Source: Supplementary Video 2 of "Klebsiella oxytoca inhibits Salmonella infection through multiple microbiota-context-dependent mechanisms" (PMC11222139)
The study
The authors use co-cultures, bacterial mutants and mouse models to test how the gut bacterium K. oxytoca affects Salmonella Typhimurium, including any roles of its toxins (tilimycin, tilivalline) and of nutrients.

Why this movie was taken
S. Typhimurium (LT2 strain EM8317, carrying an sfGFP plasmid; GFP is not described as shown) grows in a microfluidic mother machine at 37 °C. Cells sit in narrow vertical traps (30 µm long, 1 µm wide, constricted at the bottom) beside a medium channel. Fresh tryptone-lactose broth (TLB) is given for about 3 h, then sterile-filtered spent supernatant of the K. oxytoca MK01 npsA stop-codon mutant (sKO, no toxin) for 4 h, then TLB again. A companion movie uses toxin-containing wild-type supernatant. Grey is phase contrast; red is STAR RED dye marking fresh TLB. The top label names the medium. One frame per 5 min; clock in h:min, 00:00 to 15:40. Scale bar 10 µm.

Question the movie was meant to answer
How do growth, division and shape of single S. Typhimurium cells behave before, during and after exposure to toxin-free supernatant?

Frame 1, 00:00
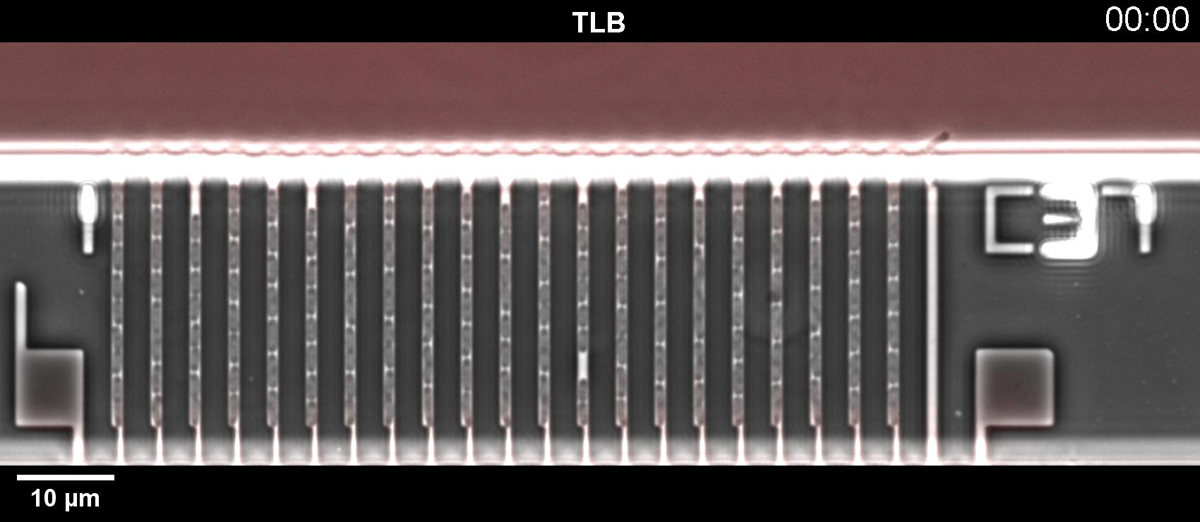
Single-file lineages of Salmonella Typhimurium fill the narrow traps, each fed by diffusion from the medium channel at its open end. The cell at the constricted closed end, the "mother", stays put. As cells along the file elongate and divide at mid-cell by FtsZ-driven septation, they push their sisters toward the channel, where flow carries the excess away. Constant renewal of medium keeps nutrients from running out and waste from building up, so growth rate and cell size should reflect the medium supplied.

The experiment will swap fresh broth for spent supernatant from K. oxytoca that cannot make tilimycin or tilivalline. This supernatant lacks the toxins but is probably depleted of preferred sugars and amino acids and enriched in fermentation products, so it tests what nutrient loss alone does to growth, division and shape.

For now the population looks well fed: the STAR RED dye confirms fresh TLB in the channel, and nearly all traps are packed with regular rods, mostly about 2.5-5 µm long. Bright gaps mark the junctions between neighbouring poles, and fainter ones are probably septa still closing. One lineage holds an exception, a rod nearly 10 µm long with no visible junction, so a rare filament exists before any supernatant. No swollen cells stand out. Such packing implies earlier growth, but one frame cannot give its current rate.

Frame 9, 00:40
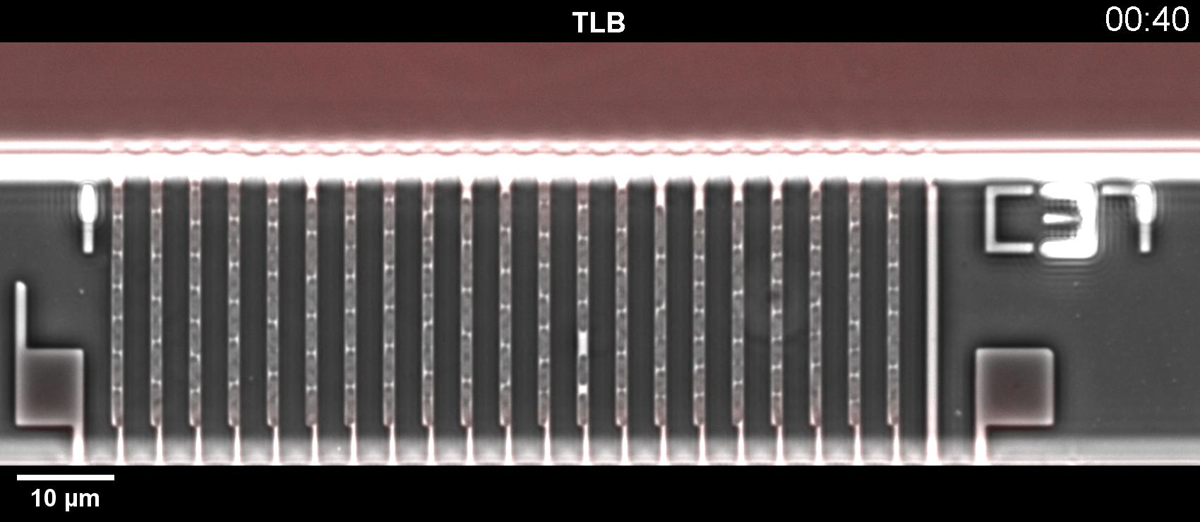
The Salmonella are growing exponentially in fresh TLB, and division keeps pace, so the lineages renew themselves while average cell size holds steady. One trap gives a clear rate. Its filament, about 10 µm long at 00:00, stays over 10 µm after a short cell appears at its outer end, and is lost to the channel between 00:20 and 00:25, leaving about 9 µm empty. The remaining cells push back toward the opening, shrinking the gap to about 5 µm at 00:35 and under 3 µm at 00:40. The file thus lengthened from roughly 16 to 22 µm in 15 min, a doubling time near 30 min. Outward movement of junctions in all the lineages agrees, at about 28 min, as expected for a fast-growing enteric in rich broth.

Elsewhere files stay packed with regular rods, so growth balances washout. In one trap the cells fit loosely: a medium-filled gap opens where the mother and her daughter have just divided, moves outward as the inner cells grow and closes near mid-file, while the next one opens behind it. The filament shows that division occasionally fails or is delayed even in fresh TLB; otherwise this is a healthy baseline before the supernatant.

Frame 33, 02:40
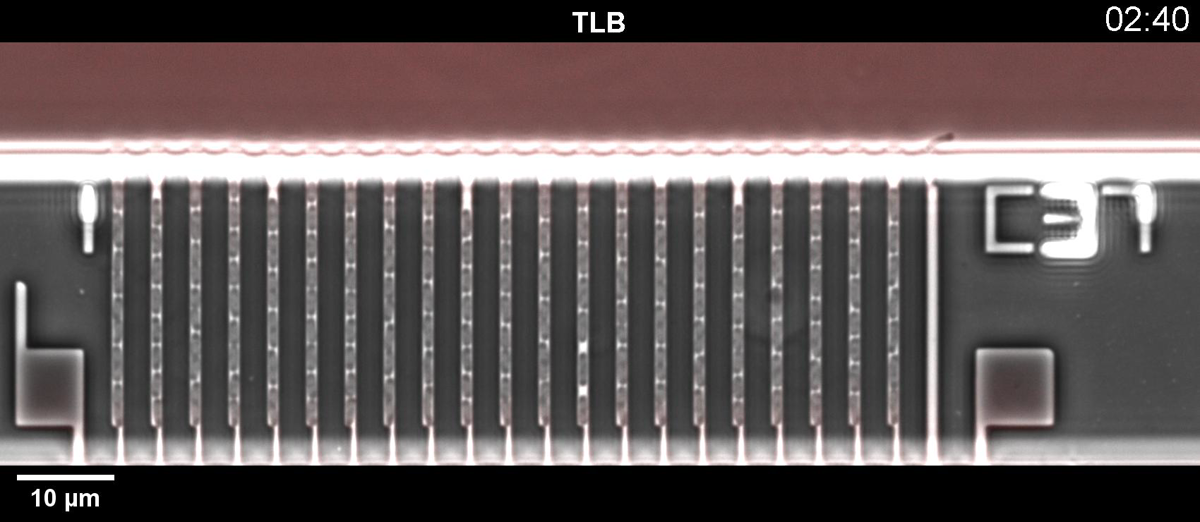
The Salmonella are still in balanced growth: elongation, division and washout offset one another, so files stay full of rods mostly 2.5-5 µm long, without swelling or new filaments over 9 µm. Across the lineages the doubling time holds at about 28 min throughout these two hours, so the interval spans roughly four generations. Lineages that had lost outer cells, leaving about 5 µm empty at their mouths at 01:00 and 01:40, had refilled within 20 min. Stable size through such turnover implies that FtsZ-driven division remains matched to biomass synthesis.

In the loosely packed lineage, gaps recur about once per generation. Each opens beside the mother after a division, is carried outward by growth beneath it and narrows to an ordinary junction near mid-file. It forms between intact sister cells, so lysis is not the cause; the daughter probably slides freely because the cells fit this trap loosely. STAR RED still marks fresh TLB, so this remains the pre-supernatant baseline.

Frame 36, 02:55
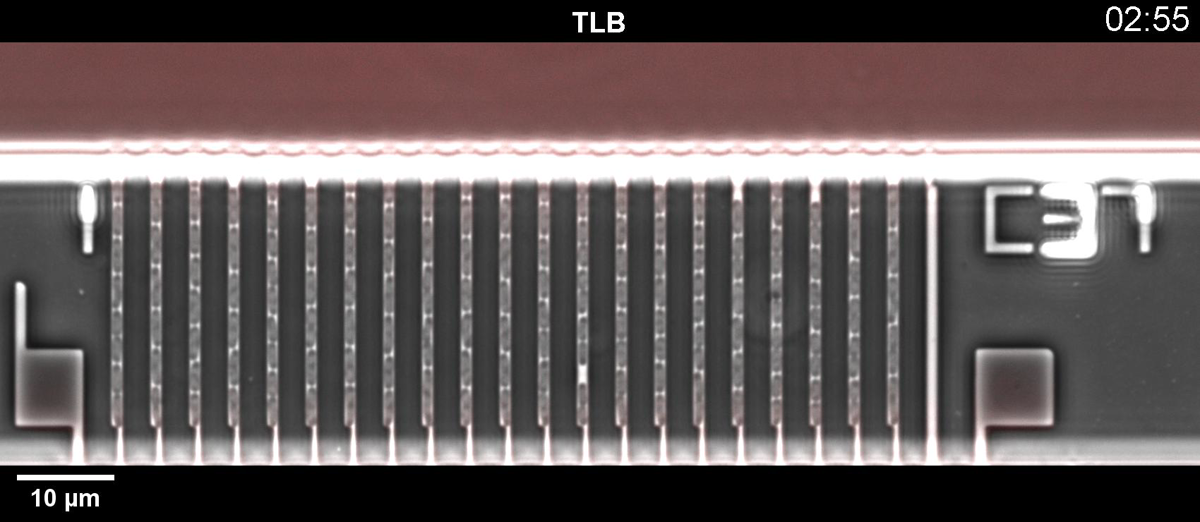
Individual Salmonella are still growing exponentially in fresh TLB, and the loosely packed lineage now gives single-cell rates. Medium gaps set off a lone cell that lengthened from about 3.3 to nearly 5 µm in 15 min, while the mother beneath it went from about 3 to 4.3 µm. Both fit a doubling time near 30 min, supporting the whole-file estimates. By 02:55 a faint mid-cell notch marks the longer cell, probably an FtsZ-driven septum starting to close. That would leave daughters of about 2.5 µm, so 2.5 to 5 µm is one cell cycle's range of lengths.

The outer of the two gaps closed to an ordinary pole-to-pole junction as the lone cell grew and shifted outward, with intact, growing cells on both sides.

Other files keep refilling and losing cells at the mouth, without filaments or swelling, and STAR RED confirms the supernatant has not yet arrived.

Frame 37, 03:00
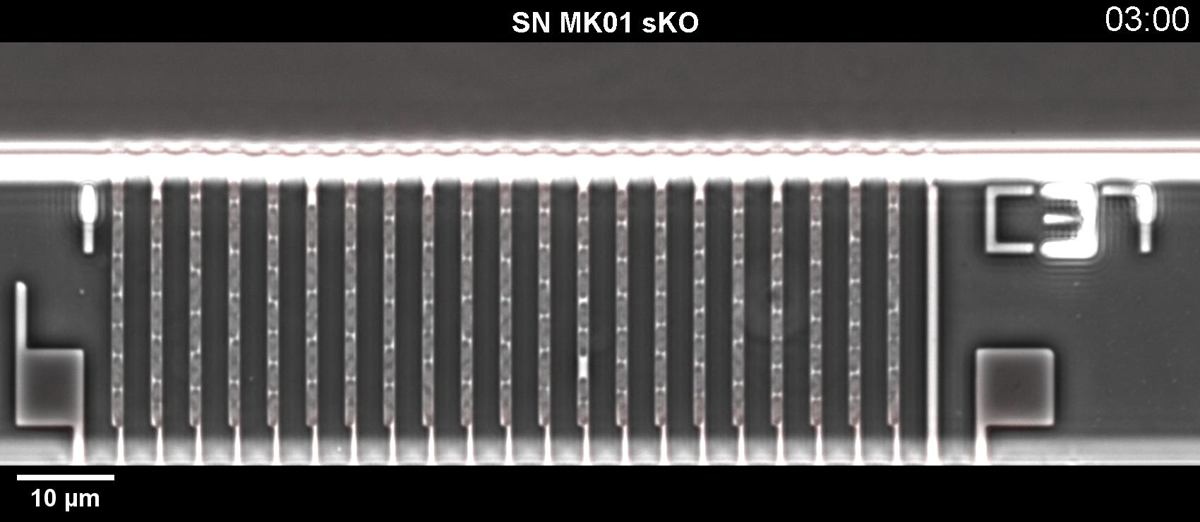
The Salmonella now meet the toxin-free K. oxytoca supernatant, but they arrive with the proteome of fast-growing cells and have not yet slowed. STAR RED has disappeared from the channel, so bulk TLB was replaced between 02:55 and 03:00. Faint dye-channel signal along the traps cannot show whether some broth remains there.

In one lineage the outermost cell was lost to the channel, while the next two lengthened from about 4.1 to 4.5 µm and 3.9 to 4.3 µm. Across all lineages, elongation over these 5 min is about 12%, a doubling time near 29 min, indistinguishable from the baseline. The exchange therefore probably reached the cells only at the end of this interval, and this growth used fresh TLB. If amino acids or energy sources are scarce, their existing ribosomes could stall at once, whereas a ppGpp-mediated cut in ribosome synthesis would slow growth only gradually.

A few mouths have emptied by 1-3 µm, which is ordinary washout. No filaments, swelling or lysis appear, so this frame marks the start of exposure rather than a response.

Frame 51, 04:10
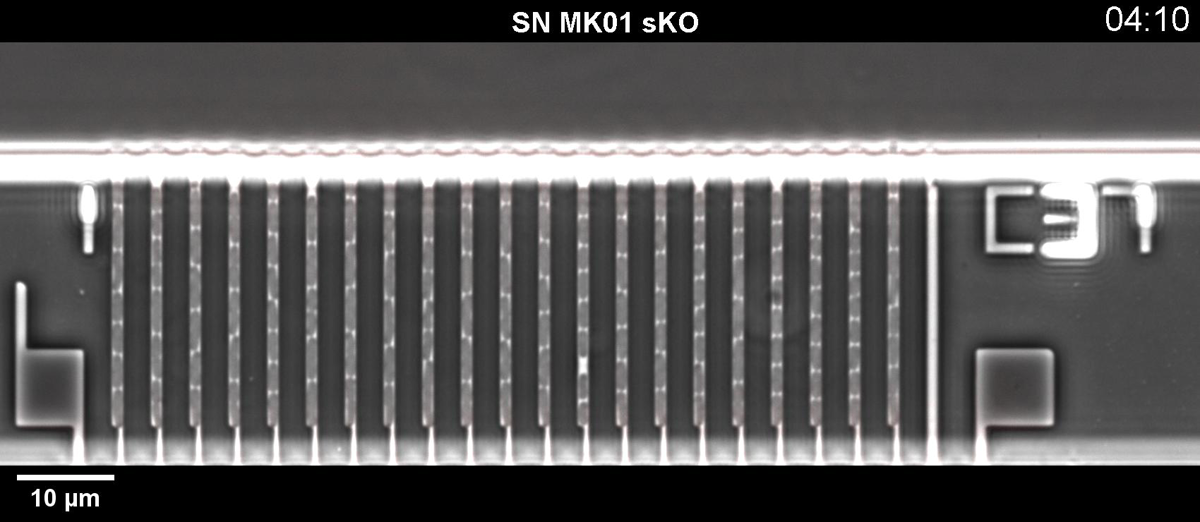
The Salmonella have stopped growing almost completely, without needing tilimycin or tilivalline. The stop is abrupt and shared by every lineage: elongation falls from about 12% per 5 min to 1% between 03:00 and 03:05, and from 03:05 to 04:10 junctions creep outward at a rate equal to a doubling time of more than 30 h. In the loosely packed lineage the medium gap hardly changes. E. coli switched from fresh to spent broth likewise halts almost immediately [PMC9719910].

A stop this fast cannot come from ribosome dilution. Peptides and amino acids spent by K. oxytoca probably left the existing ribosomes short of substrates, with ppGpp reinforcing the arrest; low pH, fermentation acids or osmotic water loss could also contribute. Typical Salmonella cannot use lactose [PMC4549013], so leftover lactose would help little.

Division stops too. Constrictions already under way finish, as in the loose lineage, where a faint junction beside the mother at 03:00 is sharp by 03:10, but hardly any new septum appears afterwards. The rods stay mostly 2.5-5 µm and their interiors become smoother and paler; slanted junctions in several files hint that they have thinned. I see no filaments or clear lysis.

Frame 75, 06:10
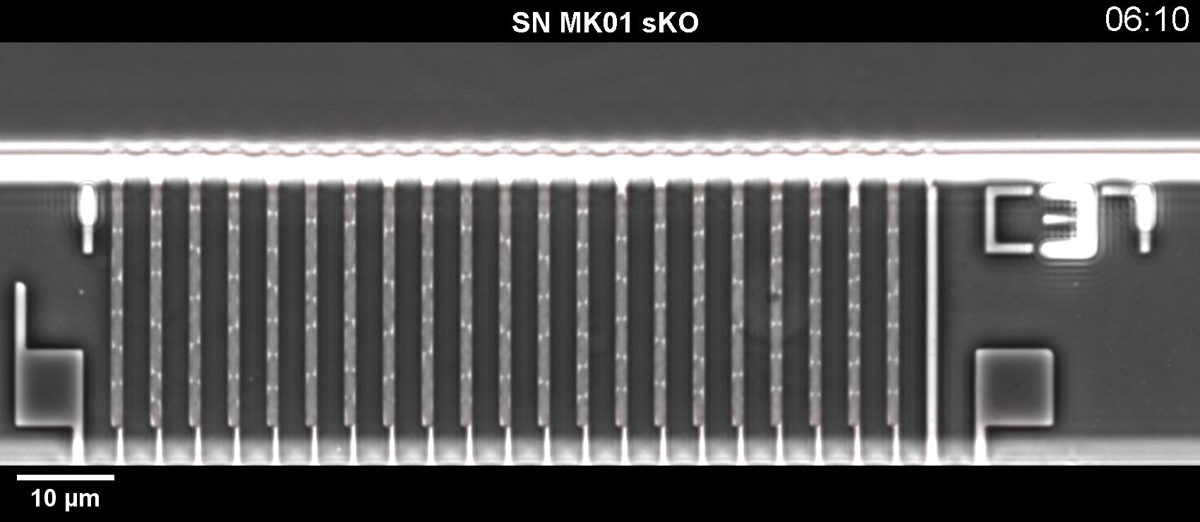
The Salmonella survive the toxin-free supernatant and slowly resume elongation. Growth stays almost nil until about 04:40, quickens around 05:00 and keeps accelerating: junctions in nearly every lineage curve outward, and the doubling time falls from over 30 h to about 13 h near 05:20 and 7-8 h by 06:00. The gap in the loosely packed lineage narrows from about 1.8 µm to ordinary contact by 06:10 as cells on both sides close in. A file that lost outer cells by 05:50 moves nearly 1 µm back toward its mouth in 20 min. This is still over tenfold slower than in TLB.

A lag of nearly two hours followed by a population-wide rise points to adaptation rather than leftover broth. Salmonella probably derepress amino-acid synthesis and turn to poorer carbon sources, perhaps fermentation acids. E. coli also begins slow growth after an initial halt in flowing spent medium [PMC9719910].

Division has not restarted with elongation: almost no new junctions appear, and the rods lengthen by only about 10%, most staying between 3 and 5.5 µm. No clear filaments or lysis are evident.

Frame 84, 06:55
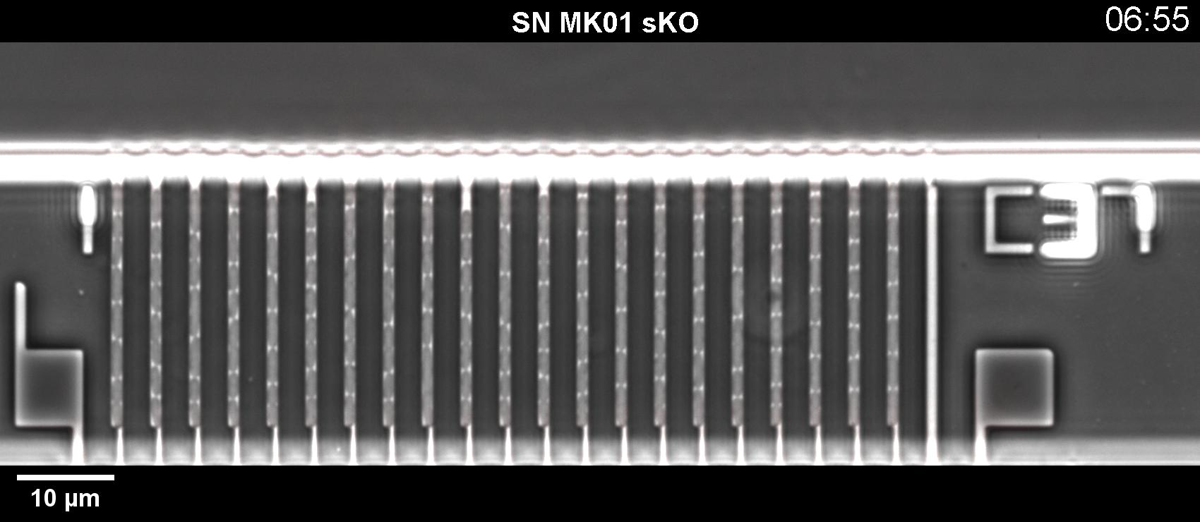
Near the end of exposure, the Salmonella have levelled off at a slow but steady growth rate and begin to divide again. Across the lineages the doubling time is about 6-6.5 h, only slightly shorter than near 06:00, so the adaptation seen earlier is approaching a plateau. One lineage loses about 3 µm of outer cells by 06:30, and the remaining file pushes about 1.1 µm back toward its mouth by 06:55. Inner junctions move less than outer ones, as expected when growth is spread along the file. Poor nutrients, with ppGpp keeping ribosome synthesis low, probably set this rate.

Faint new junctions now appear within cells that had long been undivided, often splitting the mother from a daughter: about a dozen among some 130 cells in 45 min. Septation is thus catching up with the renewed elongation.

Several other files abruptly lose 1.5-3 µm at their mouths, consistent with slow outward pushing followed by washout of whole cells. Most rods remain short. One innermost stretch lengthens to about 8.6 µm without a clear junction, but a tight septum could be hidden, so I would not call it a filament. Swelling and lysis are not evident, and the cells appear intact for the return of TLB.

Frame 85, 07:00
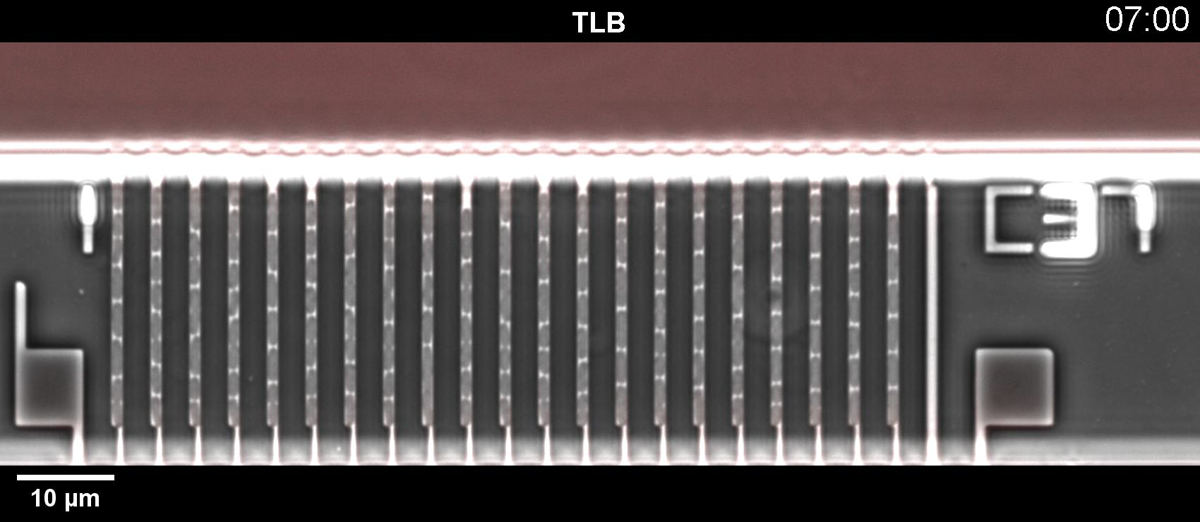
The Salmonella are back in fresh TLB but have not visibly sped up. STAR RED has returned to the channel, so bulk medium was exchanged between 06:55 and 07:00. Junctions across several files move outward by only about 0.1-0.25 µm, with outer ones tending to move a little more. Over all lineages this is about 1% elongation in 5 min, a doubling time of several hours that matches the supernatant rate. At the baseline rate the outer cells would have advanced by nearly 3 µm.

The exchange occurred within this interval, so the exposure to TLB may be very brief, and the frame says little about how fast cells can respond. Ribosomes kept through starvation could be re-used as soon as amino acids arrive, whereas full speed would probably need new ribosome synthesis after ppGpp falls. In one edge lineage the outermost cell, about 3 µm long, was lost to the channel, probably by washout. The remaining rods look intact, without clear filaments or lysis; whether they can resume fast growth is not yet shown.

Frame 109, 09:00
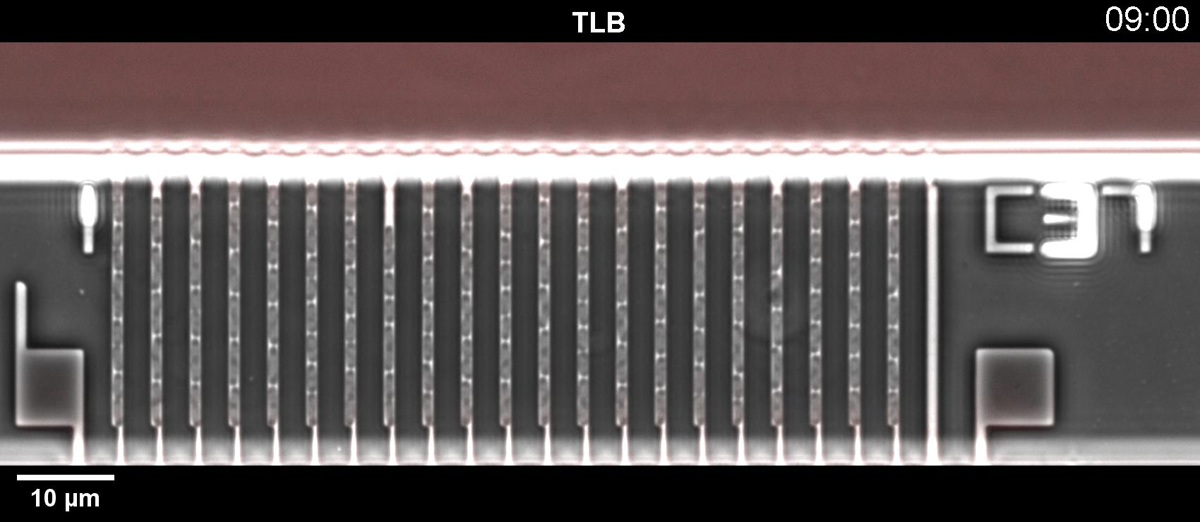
The Salmonella have recovered. Elongation jumps within 5 min: between 07:00 and 07:05 every lineage grows at about 40% of the baseline rate, four times faster than just before, and the rate then climbs to about 90% by 07:40 and full speed, doubling every 28 min or so, near 08:00. The instant part suggests that ribosomes were kept through starvation and re-used; the slower climb fits synthesis of new ones. E. coli returned to fresh broth responds in the same two steps [PMC9719910].

Division follows growth in a burst. New junctions appear throughout the files from 07:15 to 07:30, raising the visible cells per file by about a third and cutting their median length from about 3.6 to 2.6 µm. Cells arrested with replicated chromosomes were probably poised to septate. Some hidden septa may have become visible, but the delay after the medium change argues that most are new. By 08:00-09:00 most rods are again 2.5-5 µm.

One lineage produces an abnormally long body during 08:30-08:55. It protrudes into the channel, about 16 µm overall with at most a shallow notch, and its departure leaves about 4 µm empty at 09:00. It is either a filament that failed to finish dividing or two long cells end to end. With one case among 21 lineages, the supernatant's effect still looks largely reversible.

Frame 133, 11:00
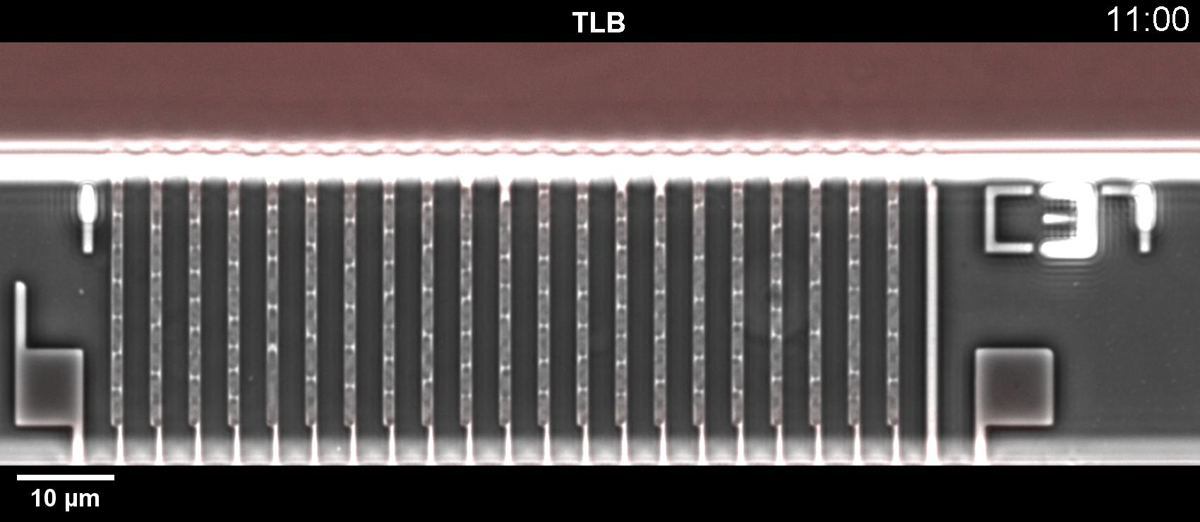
The Salmonella are sustaining fast growth in TLB: across the lineages the doubling time is steady at about 28 min, so the recovery is a return to baseline physiology. Most rods remain about 2.5-5 µm long, so septation again tracks biomass synthesis, presumably with ribosome content restored.

One lineage has a division defect. One of its cells elongates from about 6 to 11.5 µm between 09:15 and 09:45 without forming a junction, doubling in roughly 30 min as if its growth were normal. This filament is swept out by 09:55, leaving about 8 µm empty, and the remaining cells refill the trap by about 10:15.

In the same lineage the mother then also fails to divide. She lengthens from about 4 µm at 10:15 to 8 µm at 10:55-11:00, taking some 40 min to double, while her interior turns smooth. At 11:00 her forward movement stops and a small gap opens between her and her neighbour. Elongation without septation in both suggests a shared, inherited problem such as DNA damage with an SOS division block, or prophage induction; nothing here reports either. Other lineages in the same medium look normal, so this is not a population-wide effect of the supernatant.

